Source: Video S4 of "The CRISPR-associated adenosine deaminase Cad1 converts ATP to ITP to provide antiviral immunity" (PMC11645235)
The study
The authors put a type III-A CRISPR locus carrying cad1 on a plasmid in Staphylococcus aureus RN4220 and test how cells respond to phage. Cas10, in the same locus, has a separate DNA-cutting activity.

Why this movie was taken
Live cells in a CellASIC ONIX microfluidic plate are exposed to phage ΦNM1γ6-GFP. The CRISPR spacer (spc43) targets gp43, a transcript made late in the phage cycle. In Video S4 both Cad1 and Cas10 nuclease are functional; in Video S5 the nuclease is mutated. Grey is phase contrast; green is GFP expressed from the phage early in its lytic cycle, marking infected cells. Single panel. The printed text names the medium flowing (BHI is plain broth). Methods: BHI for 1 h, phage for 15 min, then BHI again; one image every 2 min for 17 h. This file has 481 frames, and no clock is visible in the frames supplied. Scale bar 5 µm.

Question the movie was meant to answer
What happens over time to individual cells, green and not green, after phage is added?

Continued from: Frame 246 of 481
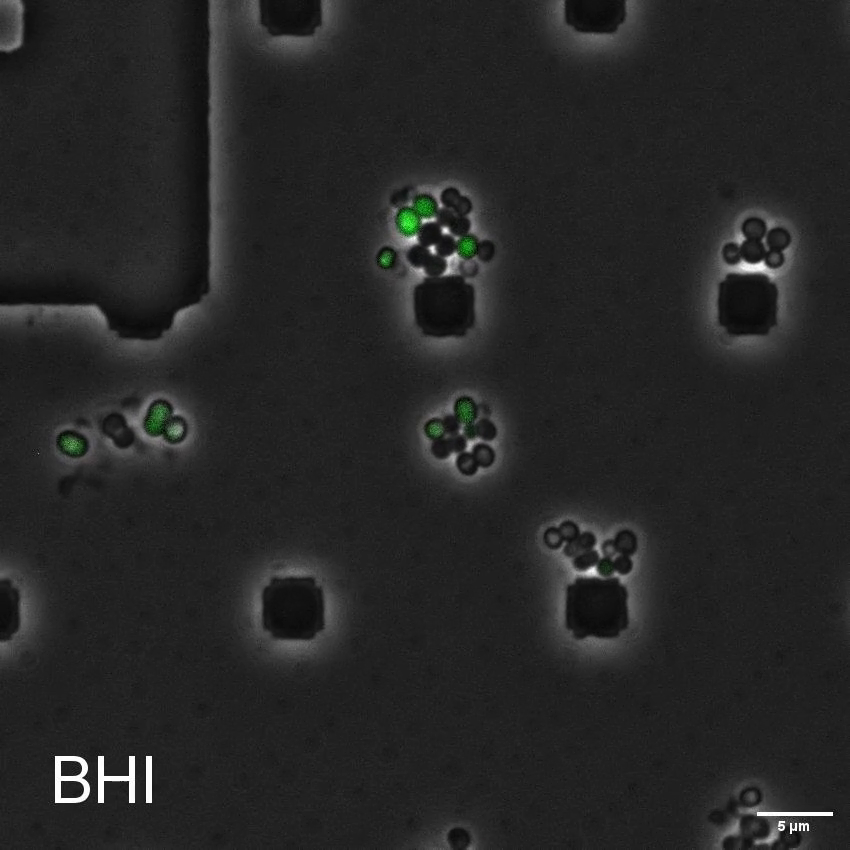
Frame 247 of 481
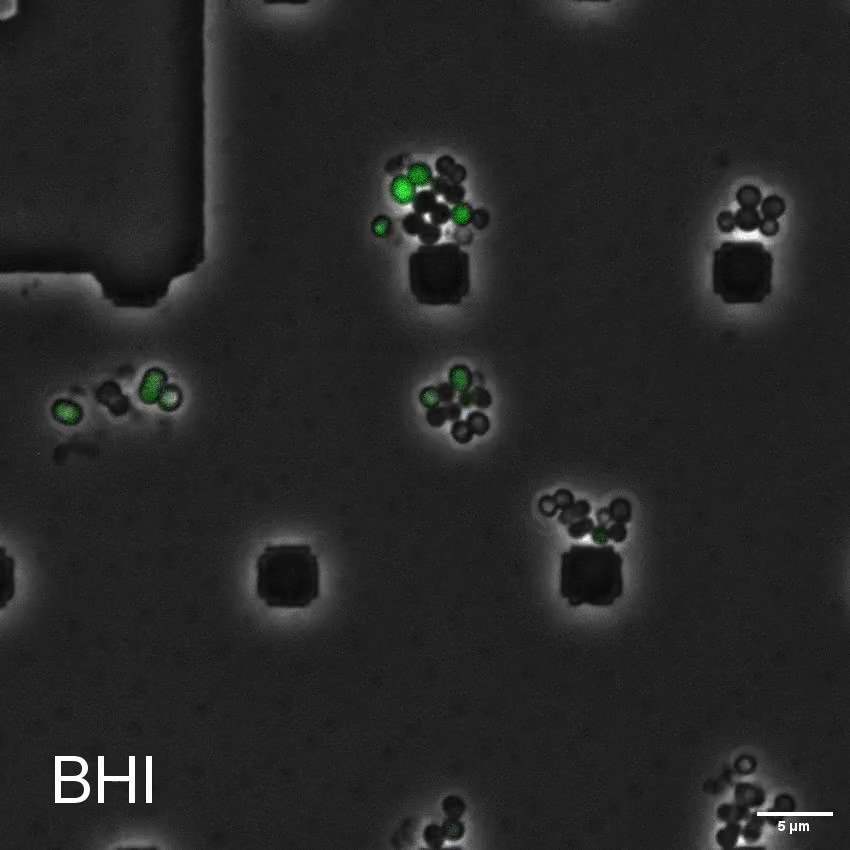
The arrested state persists over this single step, about 2 min at one image every 2 min: no cell clearly divides or lyses. The bright pair and the inner dim-pair cell of the large pillar cluster, the compact detached cell and the wall-side survivors all keep their GFP. The late-onset cell in the lower pillar group stays weakly positive, and the GFP-negative right-hand group keeps its five cells.

In the central cluster, the right-hand cell takes on a very faint GFP tint beside its weakly positive neighbour. This could be the start of phage expression, but it is near the detection limit and compression can smear weak colour between adjacent cells, so I would not call it infection unless it persists.

A shift of the field reveals more cells at the lower edge, one weakly GFP-positive; that is not evidence of a new infection. The lower-edge cell that lost its GFP earlier is still there as a dark body, so its loss was real and not a change of view.

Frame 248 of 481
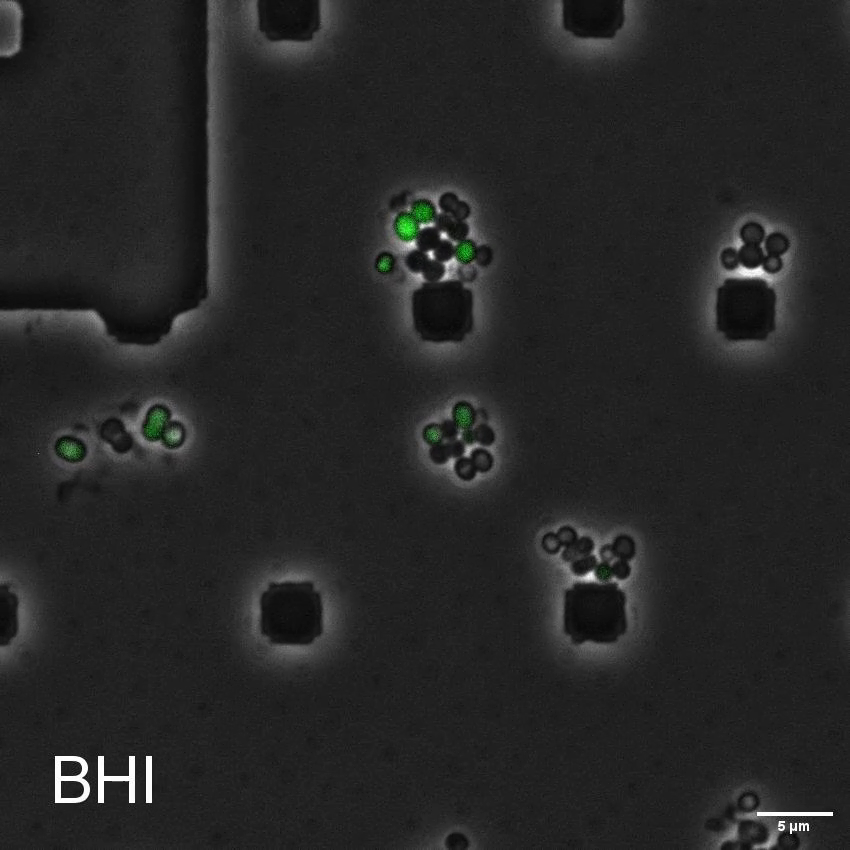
The infected population stays arrested over this single step, about 2 min at one image every 2 min: no cell in view clearly divides, lyses or begins to express GFP. The bright pair and inner dim-pair cell of the large pillar cluster, the compact detached cell and the wall-side survivors, including the pale-centred one, all keep their GFP. The late-onset cell in the lower pillar group remains weakly positive without clear brightening, and the GFP-negative right-hand group keeps its five cells.

The faint tint I noted in the right-hand cell of the central cluster is gone, while its weakly positive neighbour keeps its signal. The dark cell remains intact, so the tint was probably compression smear rather than early phage expression, and I no longer count it as a possible infection.

The whole field shifts, carrying most lower-edge cells, including the weakly GFP-positive one, out of view, so their fate cannot be judged here.

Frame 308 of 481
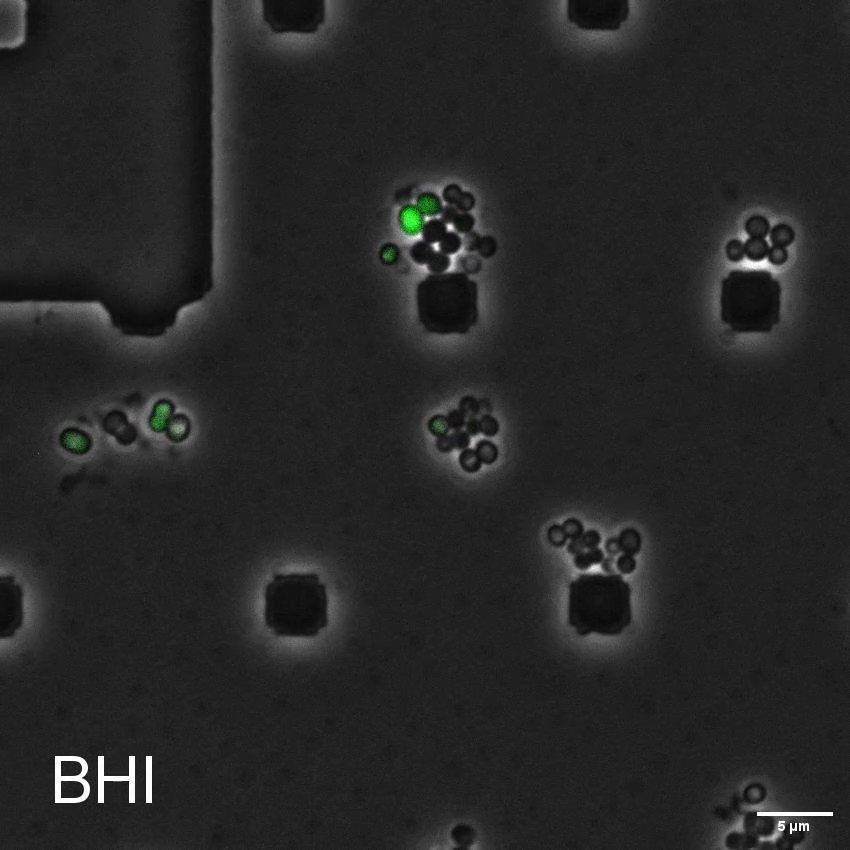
Arrest gives way in three more infected cells, showing that surviving for hours does not guarantee recovery. Over about 120 min, some 2.5 baseline doublings, no cluster adds cells and no new GFP-positive cell appears.

The upper cell of the central cluster loses its GFP within about 12 min, leaving a smaller dark body, so its envelope probably failed without complete lysis. The late-onset lower-pillar cell brightens, then collapses into a GFP-free pale remnant about 35 min into the interval, a little over an hour after its GFP appeared. That is slower than most of the early lyses, so its phage cycle may have been delayed but not stopped. The inner dim-pair cell brightens for about 70 min before it abruptly turns pale and GFP-free, hours after infection. Its collapse may be slow phage lysis or eventual death of an arrested host.

The bright pair diverges: one cell gains signal and enlarges while its partner dims, so arrested cells differ in GFP synthesis or retention. One wall-side survivor suddenly narrows, gains a waist and brightens, probably shrinkage that concentrates its GFP. The other wall-side survivors persist, and the GFP-negative right-hand group is still five cells.

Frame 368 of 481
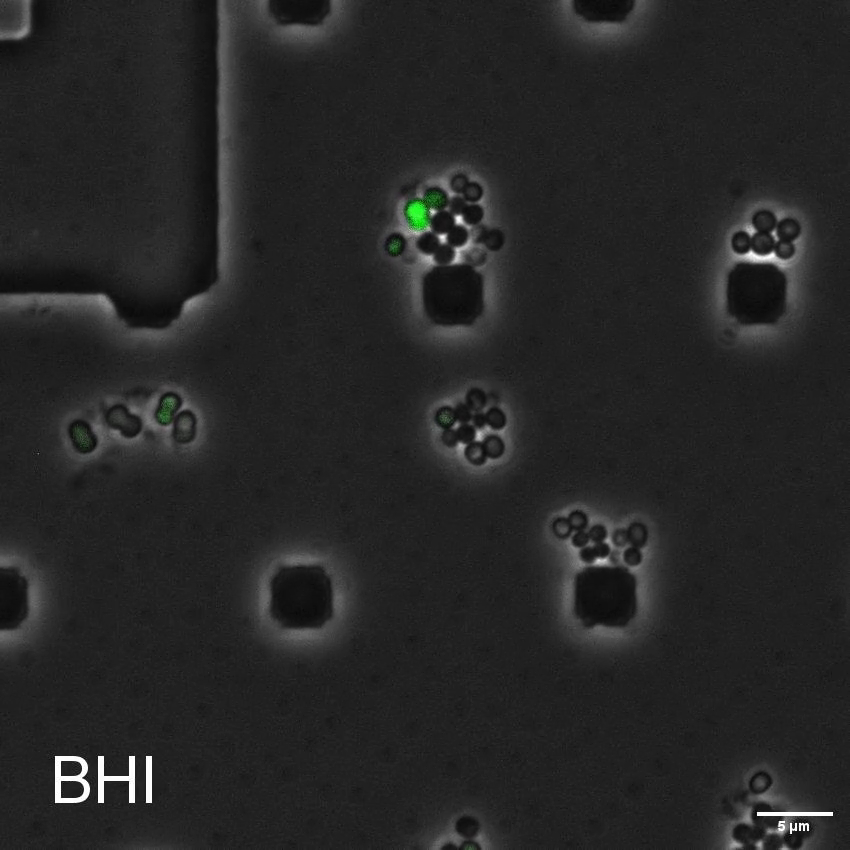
The infected population gains no new cells for another 120 min or so, about 2.5 baseline doublings, but its survivors are slowly changing shape. No clear new phage expression or abrupt lysis is evident, and the GFP-negative right-hand group remains at five cells, whose interiors have become paler than in the first hours.

Among the wall-side survivors, the pale-centred cell becomes longer and greyer around the middle of the interval and loses nearly all its GFP. The oval survivor lengthens from about 2.2 to 2.4 µm while its total GFP falls by about 60%, so leakage, breakdown or bleaching, and not dilution by growth, explains the dimming. The waisted survivor dims too. *S. aureus* normally elongates before it splits [PMC4557339], so these changes could be very slow growth, although swelling or tilting could mimic it, and no daughters separate.

In the large cluster, the brightest cell keeps its strong GFP and elongates into two unequal lobes, while its partner dims and the compact detached cell stays dim and patchy. A GFP-positive cell that appears briefly beside the pillar is drifting in the flow, not newly infected.

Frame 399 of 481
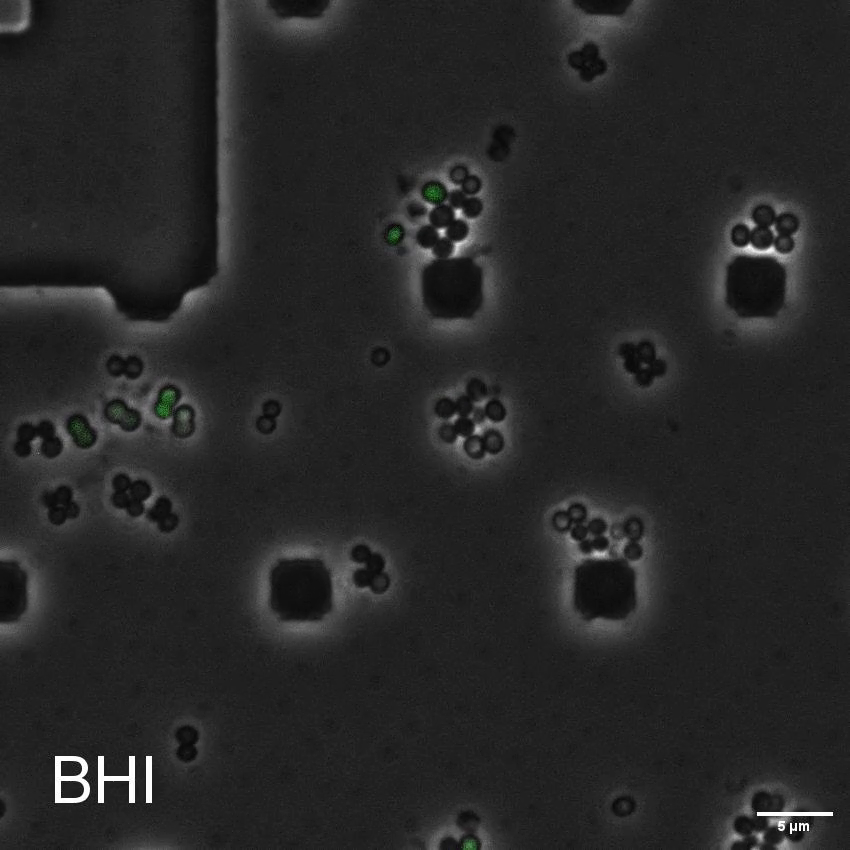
Dark, GFP-negative bacteria now arrive and at least some grow, while the resident clusters still add nothing over about 62 min. From about 30 min into the interval, pairs and small groups settle on the open floor, by a pillar and around the wall-side survivors. The group between the central and right-hand clusters goes from about four cells to six or seven in roughly 32 min, probably by division, although some cells may have joined from the flow. The chamber can therefore apparently support growth now, which weakens my idea that a chamber-wide problem still holds the residents back. The newcomers may descend from uninfected or recovered cells upstream; these frames cannot tell.

The brightest pillar-cluster cell bursts about 40 min into the interval, losing all its GFP within one 2-min step and leaving a shrunken dark remnant, so hours of arrest ended in abrupt lysis that may have released phage. The weakly positive central-cluster cell then goes dark but keeps its body. A two-lobed wall-side pair that had been dark becomes faintly GFP-positive. Other survivors brighten modestly at the same time as the focus shifts, so this may be late phage expression or an older weak signal becoming detectable. The waisted survivors still do not separate.

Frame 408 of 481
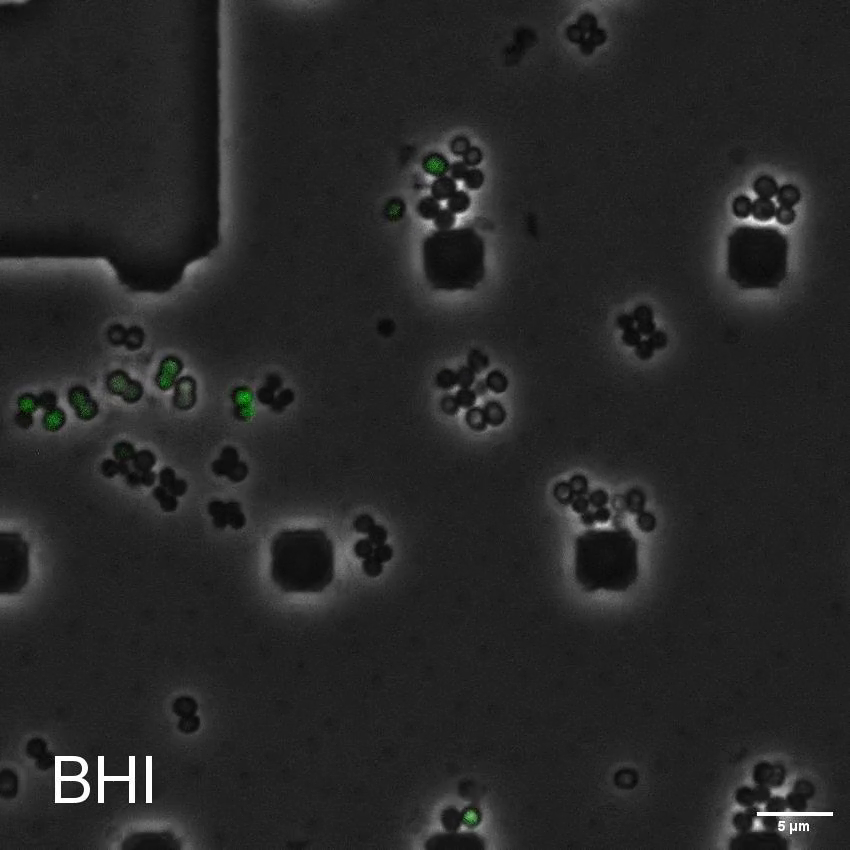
Phage infection is restarting in the newly arrived, growing bacteria, about 12 h after the original exposure. Within about 4-8 min, GFP appears in cells of two newcomer groups beside the wall-side survivors. It brightens steadily over the next 10 min, while attached sisters stay dark, so phage is entering or becoming active cell by cell. GFP precedes the late transcript that spc43 targets, so its onset does not yet mean immunity has failed.

The brightest cell of the large pillar cluster burst about 26-30 min before this GFP appears, close to the roughly 22 min between phage arrival and GFP in the first wave. Phage from that lysis is therefore a possible source, but cells upstream could have supplied it, or the newcomers may have been infected before settling. The stalled GFP-negative residents of the pillar groups do not respond, so their physiological state, or chance, may limit infection there.

One GFP-positive newcomer group disappears at the end as a similar GFP-positive pair appears nearby, probably carried there by flow rather than lysed. Other newcomer groups gain cells, through division, arrivals or both. The wall-side survivors keep GFP but still do not separate into daughters.

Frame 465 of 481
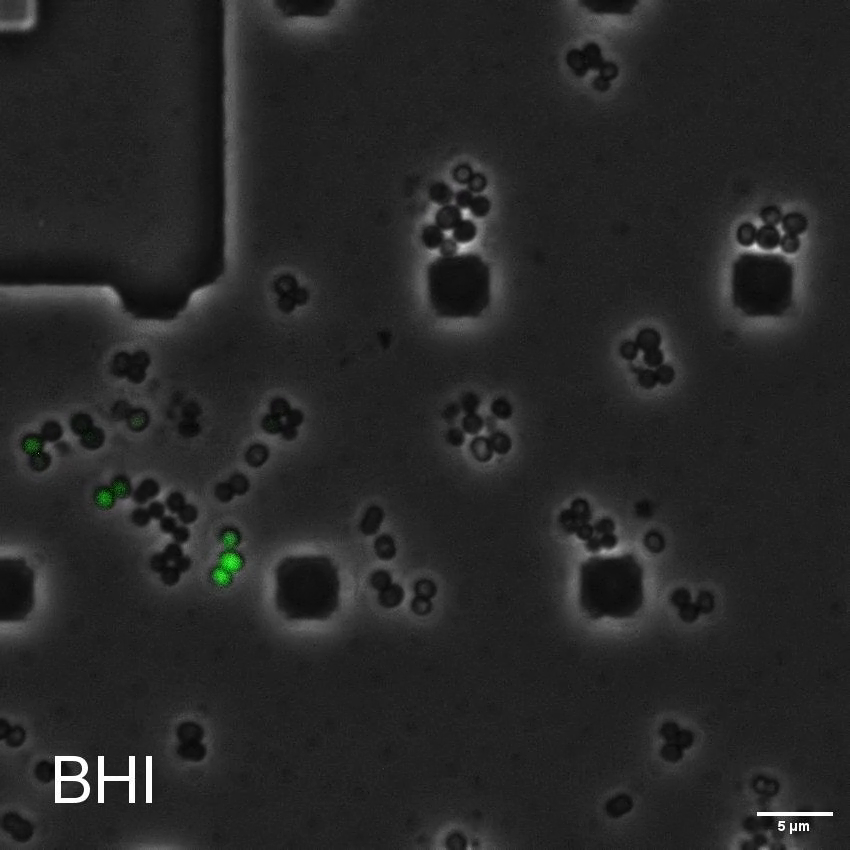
The second infection ends as mixed as the first, while the original survivors change shape and then fail. Over about 114 min, a four-cell newcomer group upstream of a pillar turns on GFP almost together, within about 12-24 min, and brightens strongly, suggesting near-simultaneous infection. One cell vanishes about 50-60 min later, probably by lysis, but three stay GFP-positive. In two wall-side newcomer groups, one GFP-positive cell each disappears early, leaving debris, while others persist as candidates for CRISPR-mediated arrest.

Among the old survivors, the compact detached cell loses GFP within about 2 min and the brightest, waisted wall-side survivor within about 10 min. The pale-centred cell first rounds into two distinct lobes, then collapses near the end. The two-lobed pair that became faintly positive late loses one half, and the last GFP-positive pillar-cluster cell darkens. The oval survivor is now deeply constricted and about 2.8 µm long, with little GFP left. Some survivors may thus have grown slowly and begun dividing, but none visibly founds a growing group.

Some GFP-negative newcomers still grow: isolated pairs become about four cells, whereas the right-hand residents remain five. Population growth thus continues through cells without visible infection.

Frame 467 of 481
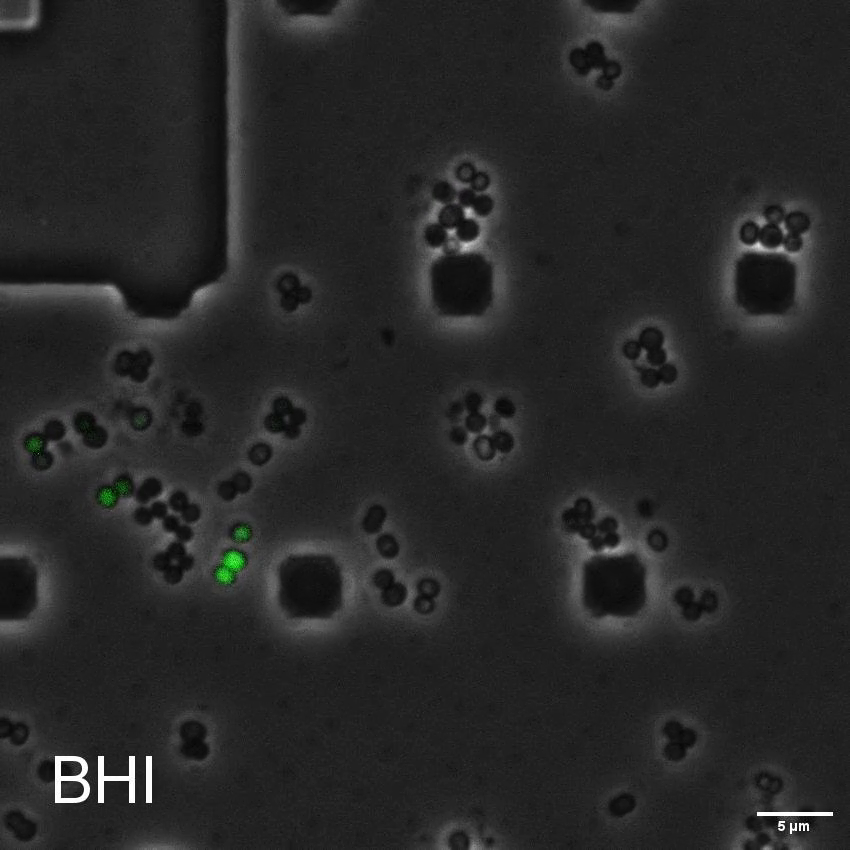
The second-wave infection remains in its mixed, non-dividing state over about 4 min, but one infected cell comes loose from its group. In the brightly GFP-positive trio upstream of a pillar, the end cell moves away from the other two, opening a clear gap while all three keep their GFP. No cell is added, so this is loss of attachment rather than division. The fourth member's earlier disappearance may have loosened the group, with flow then pulling this cell aside; wall hydrolysis during infection is another possibility, but its retained GFP argues against lysis.

Near the wall, the other clearly positive newcomers persist. So does the surviving half of the two-lobed pair, faintly positive with a pale centre, while a dark remnant beside it fades, probably as debris disperses. The constricted first-wave survivor next to them keeps only a trace of GFP; this is residual signal from a cell that has been positive for about 14 h, not a new infection, and its two lobes are still joined. The right-hand residents remain five, and the interval is too short to judge growth or recovery.

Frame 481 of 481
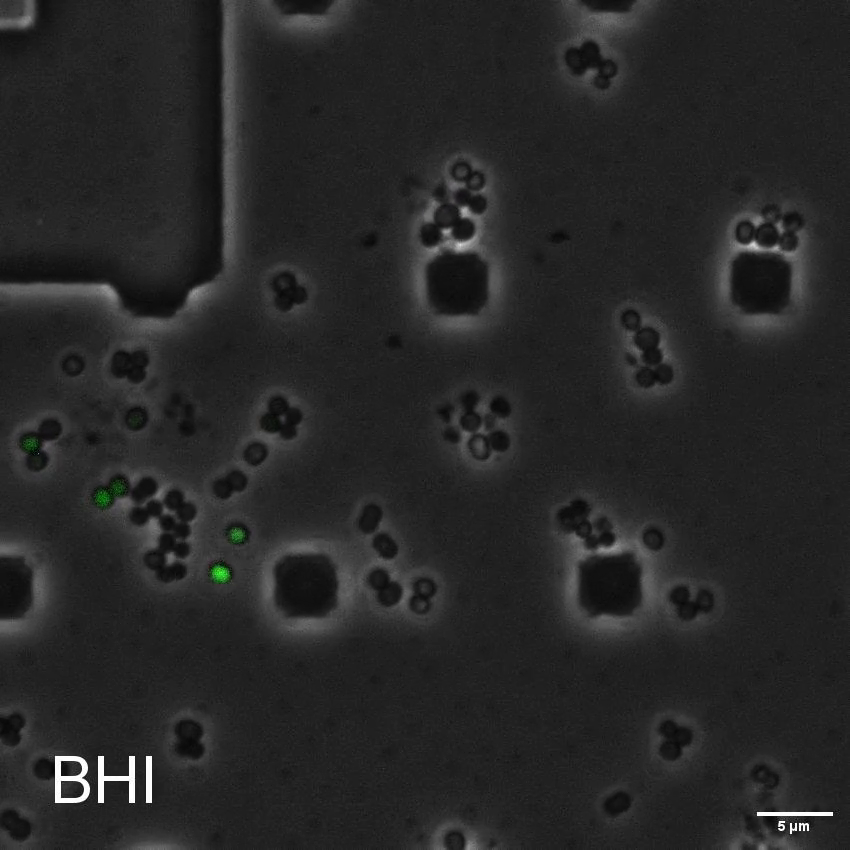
Infection is still killing bacteria as the movie ends, claiming a newcomer and the longest-lived first-wave survivor over about 28 min. In the bright trio upstream of a pillar, the brightest cell vanishes within one 2-min step, near the end. It briefly leaves a dark scrap, which suggests abrupt lysis more than an hour after the first sister was lost. Its two remaining sisters keep GFP, so similarly timed infections again end differently, perhaps because phage load or the speed of the CRISPR response varies.

The constricted first-wave survivor fails too. Both of its lobes shrink together 18-26 min into the interval, from about 3.5 to 1.5 µm² in total, and its trace of GFP disappears. It had outlasted its first GFP by about 14 h and had slowly lengthened and constricted, but it dies before separating into a growing lineage. The simultaneous collapse suggests that the two lobes still shared contents or the same damage.

Some dark residents and remnants in the older clusters also shrink or fade, including at least one of the right-hand five, fitting death rather than dormancy in those cells. A detached GFP-negative cell arrives near the wall. Infection thus leads to early lysis or to prolonged survival without net proliferation here, and no GFP-positive cell visibly founds a growing group; this alone cannot reveal Cas10's nuclease status.

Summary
In this *S. aureus* type III-A system, a Cas10 complex senses a late phage transcript. Published work shows that the resulting cyclic oligoadenylates activate Cad1, which converts ATP to ITP [PMC12669630]; this is thought to arrest growth. GFP marks early phage expression, before that trigger. At 2 min per frame, the movie covers about 16 h. For the first hour, cells doubled about every 48 min in broth without GFP. Phage flowed from about 1.0 to 1.3 h, and GFP appeared about 22 min after it arrived. Many positive cells lysed roughly 30-50 min later. GFP-negative residents also stopped dividing, within about 40 min of phage arriving. From then to about 12.5 h, surviving GFP-positive cells gave rise to no new cells; some gained signal while others lysed or lost it. A few wall-side survivors slowly lengthened and constricted. From about 12.7 h, dark newcomers arrived and at least some grew. The brightest survivor burst near 12.9 h, and GFP appeared among newcomers near 13.4 h. The last first-wave cells failed by the end or kept only a trace of GFP, and second-wave cells were still lysing or persisting. Cad1 activity was never measured.

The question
The movie answers partly. Green cells either lysed, many early and some hours later, or survived for hours without proliferating and then mostly lost GFP (frames 87, 166, 246, 308, 399, 465). At least two survivors elongated into two lobes, but each collapsed before founding a growing group (frames 368-481), so slow growth is possible and recovery is not shown. Resident cells without GFP mostly persisted without dividing: the right-hand group was still five cells from frame 166 to 465, although their interiors paled and some residents faded. GFP-negative newcomers grew, at least in part, while some relatives became infected (frame 408). This fits protection by arrest, incompletely. It cannot assign arrest to Cad1, show viability or reveal Cas10 nuclease status. In a related type III-A system using the Csm6 effector, about half of isolated arrested cells could resume growth, partly through Cas10's nuclease [PMC11708336]; no such regrowth is seen here.

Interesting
1. GFP-negative residents stopped dividing at almost the same time as GFP appeared in others, and never restarted while newcomers nearby multiplied. In another movie of the study with the same phage exposure, GFP-negative bacteria kept dividing and filled the chamber, so the exposure itself need not stop growth. These residents may carry infections below GFP detection, or have been lastingly damaged. The stall is clear, the cause uncertain. Repeat without phage and with catalytically dead Cad1, staining phage DNA and measuring single-cell growth.

2. Infected survivors were not frozen. Several brightened hours after infection (frames 166 to 308), and one lengthened from about 1.8 to 2.8 µm over 12 h and became two-lobed before collapsing. Arrest may leave some synthesis and wall growth running. I am moderately confident; shrinkage explains part of the GFP gain in some cells, and swelling could mimic growth. Photobleach GFP in arrested cells, measure recovery with and without a translation inhibitor, and label new cell wall.

3. GFP loss was usually abrupt, within 2-6 min, yet some cells left pale rings and others compact dark bodies, both early and late in the movie. The dark bodies may have leaked without bursting, perhaps limiting phage release, or may be collapsed remnants of lysis. The contrast is fairly clear, the mechanism speculative. Add propidium iodide and a phage-capsid label, and compare wild-type with lysin-defective phage.

